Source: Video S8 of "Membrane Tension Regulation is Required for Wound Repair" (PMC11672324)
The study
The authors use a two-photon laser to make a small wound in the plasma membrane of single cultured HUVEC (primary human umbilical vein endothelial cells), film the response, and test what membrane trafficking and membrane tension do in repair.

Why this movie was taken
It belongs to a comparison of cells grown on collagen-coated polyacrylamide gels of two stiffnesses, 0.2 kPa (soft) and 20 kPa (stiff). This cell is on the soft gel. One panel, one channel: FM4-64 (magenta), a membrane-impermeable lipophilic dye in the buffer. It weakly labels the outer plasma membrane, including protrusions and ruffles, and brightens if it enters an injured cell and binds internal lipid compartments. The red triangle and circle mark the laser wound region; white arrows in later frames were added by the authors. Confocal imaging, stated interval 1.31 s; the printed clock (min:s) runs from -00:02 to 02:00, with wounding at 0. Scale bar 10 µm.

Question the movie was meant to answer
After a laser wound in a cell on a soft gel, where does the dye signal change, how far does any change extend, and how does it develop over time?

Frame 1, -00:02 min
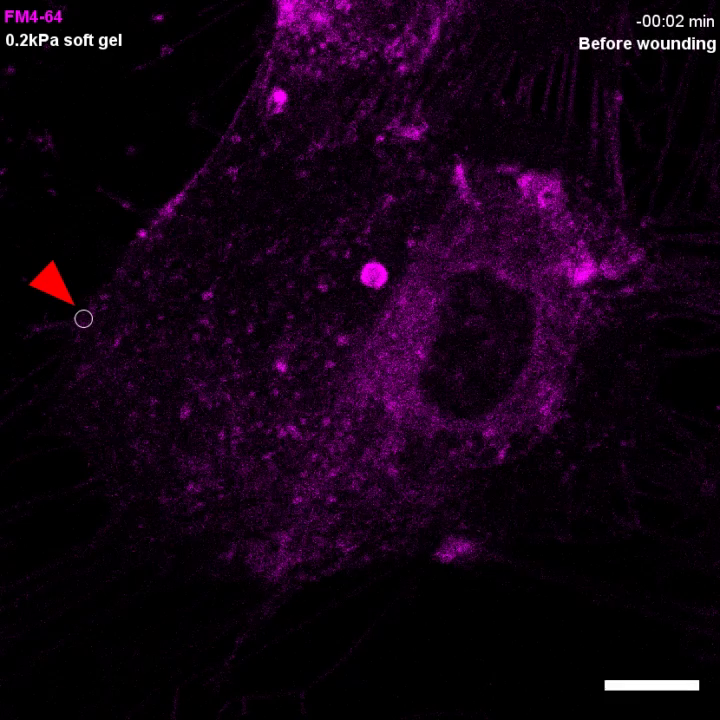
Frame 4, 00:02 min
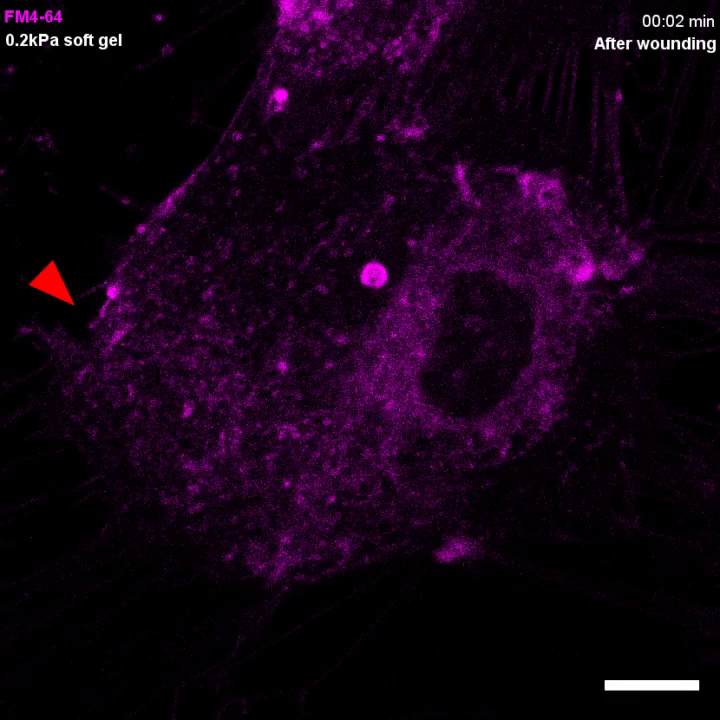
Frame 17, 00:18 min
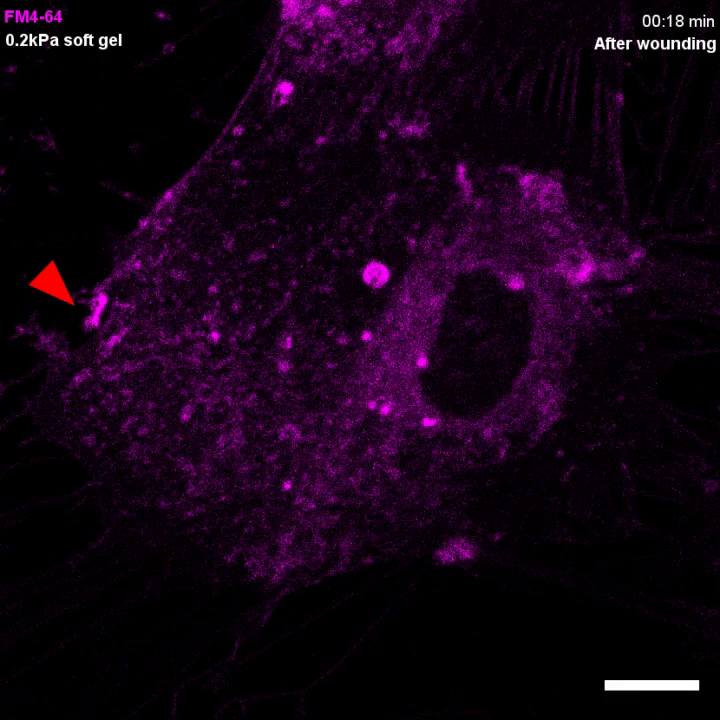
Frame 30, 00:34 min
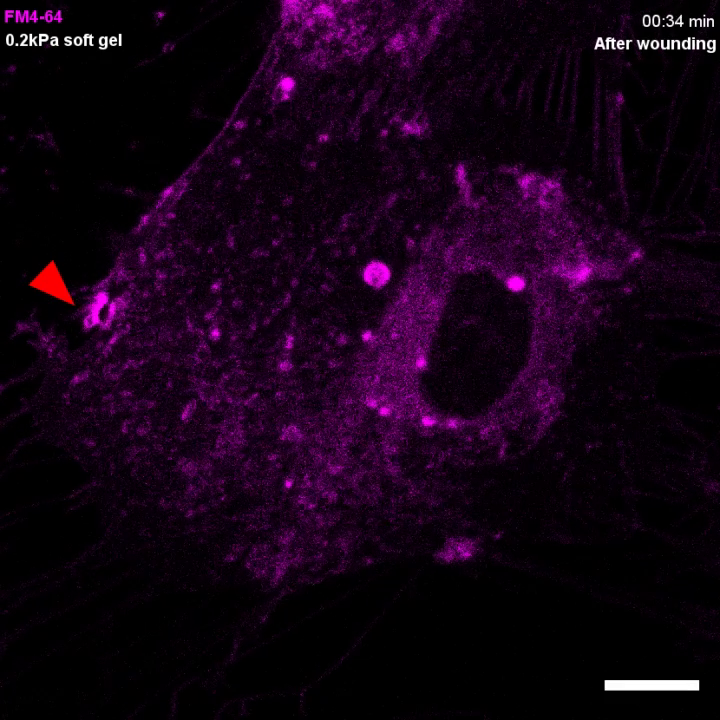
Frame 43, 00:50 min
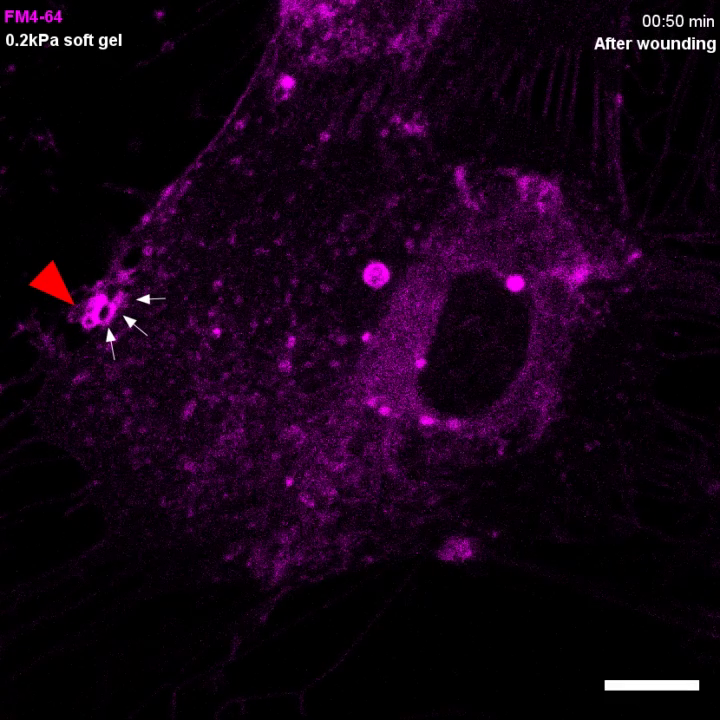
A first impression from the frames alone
Torn edge is rebuilt in steps: bead, bent rod, then a dark-centred loop with smaller rings. Seen: a labelled bead on the recoiled edge becomes a rod about 4 µm long by about 00:11 and then nearly stalls. A faint second arm on the cell-body side brightens from about 00:18 and joins the rod into a loop by about 00:31, after the lamellar dye rise has already stopped (6-8 s). Known: repair by vesicle fusion and membrane remodelling occurs at wounds in other cells. Inference: fast bunching or plugging may be followed by slower assembly of vacuoles or infoldings. The late build-up after dye entry halts suggests the visible loop is not itself what stopped the inflow.

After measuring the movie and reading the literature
Wound seal shows its back wall late
In one of five filmed cells, the only one on a soft gel, a bright bead appears at a laser wound within about a second, becomes a rod by about 12 seconds, and the far wall of a dark gap behind it lights up at about 23-25 seconds, after most visible dye entry, closing the gap into a ring.

The stages are seen in one soft-gel cell; what builds them and whether they seal the wound is untested, because there is no z-stack, fluid tracer, calcium signal or unbreached control.

The first reader's description holds up. No bead is present before wounding. At about 1.2 s a bright bead sits on the recoiled edge, 3.6 µm from the laser target. It stretches into a rod that reaches 4.2 µm at 12 s and then hardly lengthens. Behind it, on the cell side, a gap darker than the lamella is visible from about 10 s. Its far wall stays in one place and brightens from about 21-23 s, reaching half its final contrast at 24.6 s. An enclosed dark centre is present from 32 s, and small rings are added outside. The second arm does not grow out to meet the rod: a wall already beside a gap becomes bright. The start is not perfectly clean, since a streak crossed near this place at 9-13 s and the total wound signal climbs fairly steadily.

Lamellar dye reaches 94% of its peak by 7.4 s and mean dye in the rest of the cell is flat from 5 s. Most visible dye entry therefore precedes the bright loop here. This does not show that the loop has no sealing role: FM4-64 reports bound membrane rather than flux.

The other movies give mixed support. An early bead appears in 4 of 4; the rod and loop in 0 of 4. In 2 of 2 tested, the edge of a much larger delineated zone brightens with half times of 22.1 and 21.8 s, close to the arm here. But in both, that edge rises while dye is still building, so brightening after entry is seen only in this cell. The cell that fails to reseal also builds rings, so rings do not mean success.

My reading is that the inner wall is a miniature delineation boundary, where the authors' arrows point. A local tilt of the rim into focus is the main rival: general drift and sharpness are steady, but only one plane was filmed.

The paper mentions FM-rich structures confined to the wound, shows a ring-like cluster in Figure 5B, plots the early soft-gel plateau and measures end-point delineation area. I found no account of the stages. Its caption says immediate accumulation is not seen on soft gels; this movie is a counterexample. Staged plugs and later excision are known in Dictyostelium and MCF7 cells. This is a modest one-cell addition to a known kind of behaviour.

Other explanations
1. Local z-shift or tilt of the rim brings an existing wall into focus, about 25%. For: single plane, soft gel, arm fixed in x, gap and a streak near the arm visible beforehand, lamella dimming as the arm brightens. Against: drift under 0.4 px and sharpness elsewhere unchanged; bead and rod do not dim; similar half times in 2 other cells. Local z motion is not excluded; a z-stack is the missing test.
2. A sealed vacuole or infolding opens to the bath or fuses with the surface, so its wall takes up dye at about 23 s, about 15%. For: gap precedes wall brightness, fast half rise. Against: brightening continues to 44 s; no fluid-phase tracer to test it.
3. Laser-damaged membrane or debris clumping, unrelated to sealing, about 5% for the loop, more plausible for the bead. For: bead and rings also form in the cell that fails to reseal. Against: ordered late wall on the cell side.
4. Noise, whole-field drift, or drawn arrows: rejected.

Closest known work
Nearest: PMC11672324 (source, opened): same movie, early plateau and delineation site; what is left as new is the order and timing of the visible stages in this one cell.
PMC10161044 (opened, same group): HUVEC laser wounds reseal within 30 s; CLEM shows convoluted vesicular membranes and endosomes at and near the wound; it argues against a large intracellular patch. Differs: no time course of a loop in the passages read.
PMC7226253 (opened, passages): Dictyostelium; FM1-43 stays as a dot at the wound and the plug is built in two steps depending on calcium and calmodulin. Same: staged wound-site plug. Differs: organism; no dark-centred loop with a late inner wall in the passages read.
PMC5696365 (opened, passages): MCF7; annexin-driven edge curling and closure within 10-15 s, then sometimes excision of the damaged part. Same: fast closure then slower demarcation. Differs: annexin markers, cell type.
PMC9527316 (opened, passages): endothelial FM4-64 signal restricted to the wound after resealing; no staged structure in the passages read.
PMC13374510 (not opened, search abstract only): annexins form an immediate plug; annexin A11 and CHMP2B act in sequence.

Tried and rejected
Rejected as full explanations: repeated frames, whole-field drift and general focus change, drawn arrows (start after loop closure), clipping at arm onset. A first crop missed the wound and was redone. Arm growing out towards the rod: not supported, it brightens in place. Loop as a sign of successful sealing: rejected, rings also form in the non-resealed cell. General rule that the boundary forms only after dye entry ends: dropped, 0 of 2 other cells tested agree. In the glass Dynamin-2 cell a ring in frame 3 becomes a solid bead by frame 4, the opposite order. The soft-arm 10% time in a check (2.5 s) reflects early dye and the streak and is not used as onset. Five searches for wound-site rings, plugs, vertex fusion or excision returned no title or abstract with this sequence. Not possible here: z-stack, fluid-phase dye, calcium reporter, EM, irradiated-but-unbreached margin.

